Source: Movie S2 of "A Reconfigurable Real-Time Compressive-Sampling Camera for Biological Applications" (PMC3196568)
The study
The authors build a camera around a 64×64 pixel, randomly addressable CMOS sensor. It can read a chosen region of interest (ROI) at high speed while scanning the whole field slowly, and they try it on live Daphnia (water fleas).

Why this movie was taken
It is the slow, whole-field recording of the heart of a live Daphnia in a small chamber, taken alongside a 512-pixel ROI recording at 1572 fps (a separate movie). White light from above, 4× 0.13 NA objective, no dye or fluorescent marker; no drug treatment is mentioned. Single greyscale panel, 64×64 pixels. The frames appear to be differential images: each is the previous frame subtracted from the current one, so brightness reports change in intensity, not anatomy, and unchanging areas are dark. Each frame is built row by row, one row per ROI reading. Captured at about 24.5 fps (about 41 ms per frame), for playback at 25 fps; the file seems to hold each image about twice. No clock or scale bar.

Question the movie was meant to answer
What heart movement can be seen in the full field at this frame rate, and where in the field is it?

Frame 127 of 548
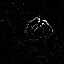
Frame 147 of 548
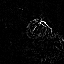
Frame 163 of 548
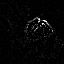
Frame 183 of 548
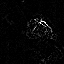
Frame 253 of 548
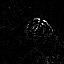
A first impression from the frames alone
Haemocyte-like bodies return to the heart in pulsed one-way steps, while the flanking lines are pulled late in each contraction. Seen: compact specks beside the lines that can be followed move only towards the heart (e.g. frames 113-118; specks also present in 297, 313, 321), with larger steps around contraction. The lines are bright in late contraction (63, 94, 125, 157, 297, 484) and weak in refilling. Known: Daphnia has an open circulation, with the heart inside a pericardial sinus. Inference: as the heart shrinks in a confined sinus it may draw venous haemolymph into the sinus, so each stroke both ejects blood and primes the next filling. The direction is firm; the suction mechanism is a guess based on few tracks.

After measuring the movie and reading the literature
Water-flea blood return surges late in heart contraction
In one live water flea, particles that look like blood cells drift one way towards the heart all through the beat, fastest late in each contraction and slowest just before and as the next one starts; the cause is untested.

A water flea has a sac-like heart and no veins: blood finds its own way to the space around the heart and enters through a pair of slits. The first reader saw specks moving only towards the heart, in larger steps around contraction, and guessed that the shrinking heart draws blood in.

What speaks against this comes first. Over contraction as a whole the specks are no faster than in filling: 29 of 54 tracks. They are slowest as contraction begins. The first third of the movie shows no significant modulation by itself. There is one animal, no pressure measurement, no cardiac pause, and no other movie with both heart and stream.

What holds is the direction. Of 56 tracks in a stream clear of the lines, 54 ended nearer the heart and one farther; 26 of 283 single steps went backward, some probably linking errors. The specks run along the lines and over the dome. The folded beat, 121 cycles at 5.42 Hz, shows the wall moving in at phases 0.2-0.63 and out afterwards. The median speck step rises from 1.4 pixels at phase 0.17 to 3.1 at 0.61, then falls through filling. Shuffling the phase of whole tracks gives p = 0.003. Artificial constant-speed specks gave no such curve. The lines are active from about 0.3 to 0.65, as the reader said, but that they are pulled is not shown.

So this is a steady stream with a surge in late contraction that carries into early filling, not separate pulsed steps. A closed, nearly fixed blood volume could produce it, but the simplest form predicts fast flow from the start of contraction. The delay fits equally a push travelling round the body. Tugged tissue could add to it: about 0.7 pixel would be enough. If the specks are drawn at their previous position, the surge moves earlier and contraction becomes faster in 43 of 52 tracks; the images could not settle this. That the specks are blood cells is inferred from size and path.

The source paper shows one blood cell pulsing with each beat in another recording (Fig. 17), without its timing against the heart. PMC7552287 tracked haemocytes at this very site returning to the heart with large speed swings, but not, in the sections read, against heart phase. The constant-volume idea is known in molluscs and contested in places. What is left is the timing in one animal: a modest new case of a known kind.

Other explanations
1. Push from behind: the ejection pulse travels round the haemocoel and drives blood back, with a delay. For: explains the lag; a cell elsewhere is pulsed too (Fig. 17). Against: no transit measured. About 0.35.
2. Steady flow on tissue tugged back and forth by the heart. For: the lines move in an overlapping phase; specks shift sideways by 0.2-0.3 px/frame at 0.6-0.7; the modulation equals only about 0.7 px peak-to-peak of displacement (calculated). Against: no phase-locked tissue signal in the outer stream (1.95-2.7 grey levels throughout), though featureless tissue would give none. About 0.2.
3. Detection or linking bias. Against: synthetic constant-speed specks show no modulation. The simulation lacked crossing cells and backward mislinks. About 0.07.
4. Debris outside the carapace. Against: specks follow the stream, pass over the dome and vary with heart phase. About 0.05.

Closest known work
Nearest: PMC7552287 (opened) tracks haemocytes at 200 fps in the dorsal area directly behind the heart in D. magna, D. similis and Moina, and says they return to the heart; D. magna maximum 2780, mean 960, minimum 117 um/s. Same site, direction and large speed swings. Left as new: the phase of the surge against heart-wall motion, absent from the sections read (its supplement was not available to me).
PMC3196568 (source, opened): pulsed cell in Fig. 17, no heart phase.
PMC6361212 (passages): cites the constant-volume hypothesis for molluscs and argues it is not needed for return from the mussel foot.
PMC6147405 (passages): D. magna heart anatomy, no flow.
PMC10822924 (passages): alary muscles and ostial inflow in insects.
PMC7380006 (not opened, abstract): late-systolic net inflow to the human heart.

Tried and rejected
My first wording, that specks are fastest 'while the heart contracts', was dropped: whole contraction against filling is 29 of 54. Step-level p = 5e-5 was replaced by the track-level test, p = 0.003. Speck brightness against step size, to settle new or old position: no correlation. Direction of line displacement: ambiguous. Beat frequency in S4 tracks: no clear beat. Outflow at lower right: forward 235 against 124 and reverse 185 against 131 expected, mixed with tissue motion, not used.

